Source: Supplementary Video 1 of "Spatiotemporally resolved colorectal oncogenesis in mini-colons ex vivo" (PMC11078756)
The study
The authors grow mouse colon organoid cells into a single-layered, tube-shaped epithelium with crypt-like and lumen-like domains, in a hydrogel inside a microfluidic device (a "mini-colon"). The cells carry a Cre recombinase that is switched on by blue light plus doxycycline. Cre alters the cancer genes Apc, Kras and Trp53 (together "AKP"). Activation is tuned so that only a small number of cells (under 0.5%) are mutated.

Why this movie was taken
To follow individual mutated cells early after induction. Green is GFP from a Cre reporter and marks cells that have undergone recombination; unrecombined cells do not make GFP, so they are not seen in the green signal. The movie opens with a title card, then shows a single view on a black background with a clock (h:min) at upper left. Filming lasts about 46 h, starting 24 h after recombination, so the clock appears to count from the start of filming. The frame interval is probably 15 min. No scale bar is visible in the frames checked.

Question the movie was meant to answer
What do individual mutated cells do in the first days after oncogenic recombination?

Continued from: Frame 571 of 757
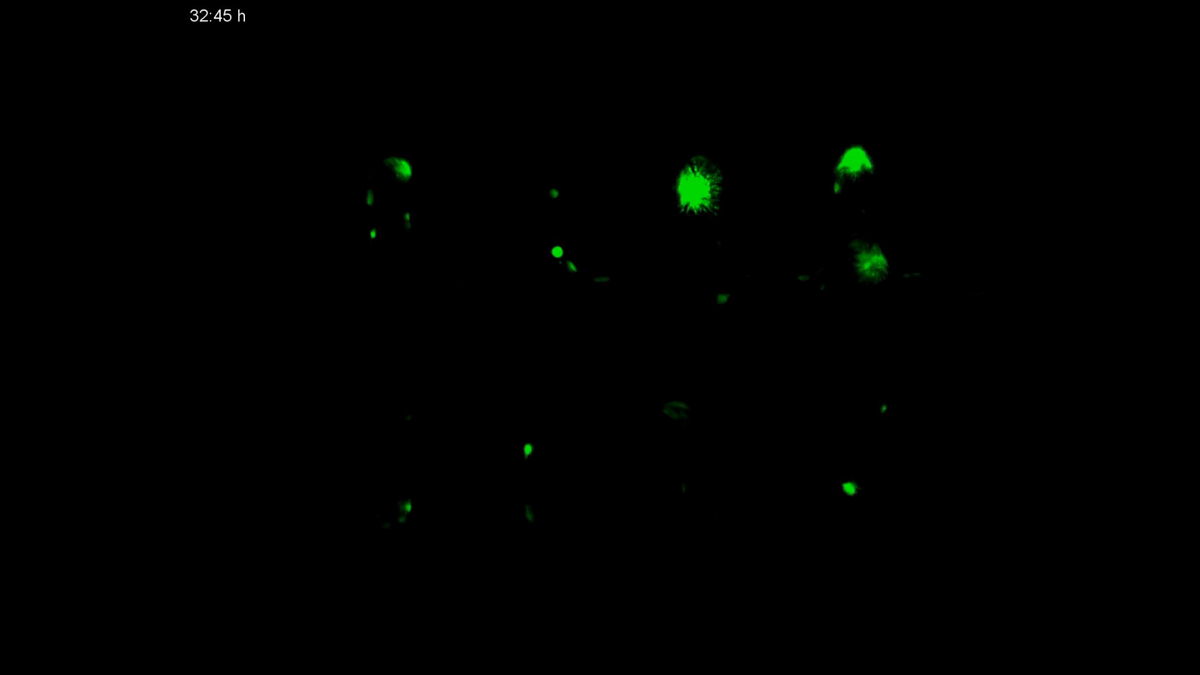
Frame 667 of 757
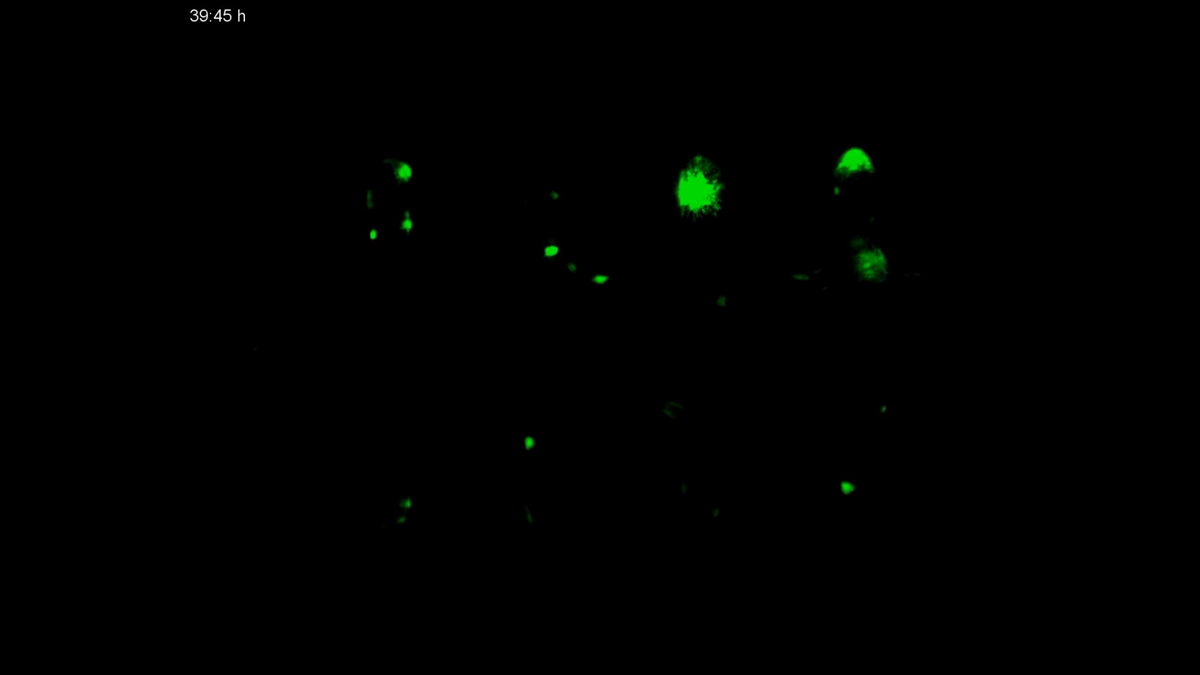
The recombined cell that rounded at an upper pocket's mouth survives and re-spreads: it stays a sphere until 33:15 h, about an hour in all, is elongated again by 33:45 h and broadens into an oval from about 36:00 h. Regaining shape without a burst of fragments argues against apoptosis or completed extrusion. An hour matches mitosis in intestinal organoids, where rounded cells divide in about 60 minutes (PMC5702049), so this is the best candidate division so far. No pair separates and the projected area does not change, however, so hidden overlapping daughters and a reversible rise in cortical tension both remain possible.

Further along the wall, a thin, dim cell brightens steadily until about 36:15 h while the cell between them fades. Such opposite changes in neighbours suggest cell-by-cell differences in GFP content or depth. In the pocket at the other end, a new body appears beside a dim side cell at about 32:30 h and outgrows it in brightness. The dim cell stays much as it was, so late GFP or entry into focus fits better than its division.

The large round mass and the groups beside it barely enlarge. About 64 h after recombination, most visible mutants are persisting or fading, with no clear clonal expansion.

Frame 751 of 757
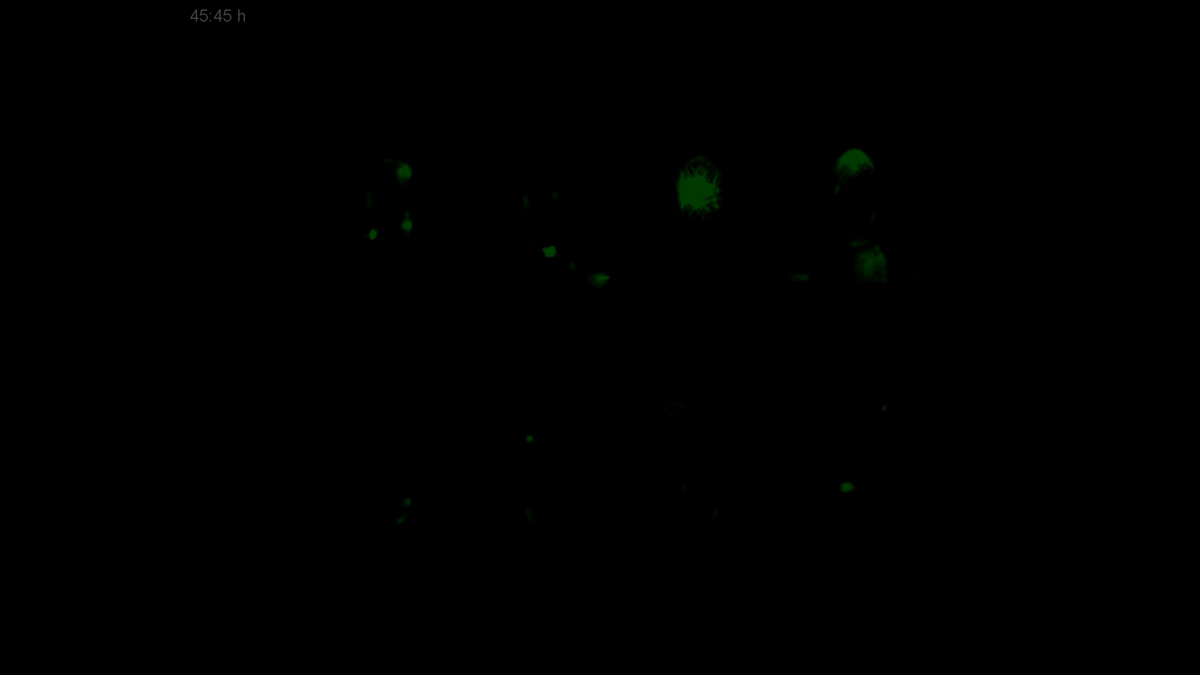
The recombined cells end the recording about 70 h after Cre induction with continued loss of single cells and persistence of a few bright groups, still without clear clonal expansion. A dim wall cell is present at 41:15 h and gone at 41:30 h without visible fragments, too sudden for gradual GFP loss; detachment or membrane rupture fits better. On the side of a lower pocket near its mouth, a bright cell stretches from 40:00 h, shows a second small lobe by 40:30 h, then shrinks to a weaker sphere less than half its former area by 42:45 h that remains. Death or extrusion that leaves a remnant is likely, because no second cell survives nearby.

On the upper wall, the cell that had brightened pushes out a lobe toward the lumen between 42:15 and 43:30 h and has drawn it back by 44:00 h. A reversible bleb or a neighbour passing in depth could do this; no daughter remains.

The large round mass keeps its radiating edge and nearly its size, and the cap on the outermost pocket is stable. Their signal is probably saturated, which could hide cell boundaries and divisions. The general dimming at the end is the movie fading out, since the clock fades too. Sustained mutant growth, if it follows, probably begins later than this window.

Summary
The mini-colon is a single-layered epithelium whose cells are held by their neighbours, with crypt-like pockets opening onto a lumen; turnover normally balances division against shedding. Cre marks rare recombined cells with GFP; from other work, the AKP changes favour Wnt and MAPK signalling and weaken p53 responses. At the start (24 h after recombination), more than thirty GFP-positive sites, many dim, lie in pockets and along lumen-like walls, and they hold position for the first 90 minutes. From about 02:15 h, several cells round or shrink and fragment, including the bright wall body and the bright group in a lower pocket, whose dimmer neighbours at the pocket's tip survive to the end. This fits apoptosis and clearance; a body at another pocket's tip breaks up the same way at 16:00–18:45 h. Other sites vanish within 15 minutes without fragments. Meanwhile, one dim upper-pocket site brightens from about 02:30 h and enlarges into a round mass with radiating edges, then stops growing by about 13:30 h. A group at the outermost upper pocket's mouth emerges at about 18:30 h and strengthens for some nine hours. Later, many wall cells dim or vanish, while a few bright pocket groups and single cells persist to 45:45 h.

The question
The movie answers this partly. Individual recombined cells have divergent fates: some die by fragmentation (frames 149–379), some disappear suddenly without fragments (frames 187–283, 379–475 and 667–751), some fade slowly, some change shape yet survive (frames 571–667), and a few sites brighten and persist. None clearly divides, and before the final fade about two dozen sites remain, fewer than at the start, without obvious clonal expansion. That is not surprising so early: in mouse small intestine, Kras-mutant stem-cell clones differed only subtly in size from normal ones at 72 h (PMC3983678). Much of the dimming in the first 8 hours is shared by most sites, so it is probably bleaching or focus and inflates apparent loss. Saturated groups could hide divisions. GFP does not prove that all three genes recombined, and without a non-oncogenic control, these fates cannot be attributed to the mutations.

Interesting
First, recombined cells are lost in two ways. Some fragment over hours, mostly in the first 12 hours, in both niches. Others, such as an upper-pocket patch (10:00–10:15 h), a lower-wall patch (22:00–22:15 h) and a wall cell (41:15–41:30 h), lose all or nearly all their remaining signal in one interval while neighbours are unchanged, which suggests membrane rupture or sudden detachment. Confidence is high for the two patterns, low for the causes; acute Apc loss raises apoptosis in mouse small intestine (PMC3040687), but Cre damage, light stress or normal shedding could act too. Test with a caspase reporter, a membrane-integrity dye and Cre-only reporter controls.

Second, an upper-pocket site goes from barely visible to a large mass with radiating edges, much of it within two hours, then plateaus. That first rise is too fast for division, so GFP accumulation, a spread cell with processes between neighbours or movement into focus is likelier than a growing clone. Confidence is high that the signal expands, low on cell number. Test with membrane and nuclear reporters, three-dimensional imaging at lower exposure, and EdU.

Third, a cell at another upper pocket's mouth is a sphere for about one hour (32:15–33:15 h), then re-spreads without a visible split. The duration matches mitosis in intestinal organoids (about 60 minutes, PMC5702049), but its area does not change and no pair separates, so reversible cortical tension or resisted extrusion is also possible. Confidence is high for the shape change, low for division. Test with a histone reporter, a FUCCI reporter and myosin imaging.

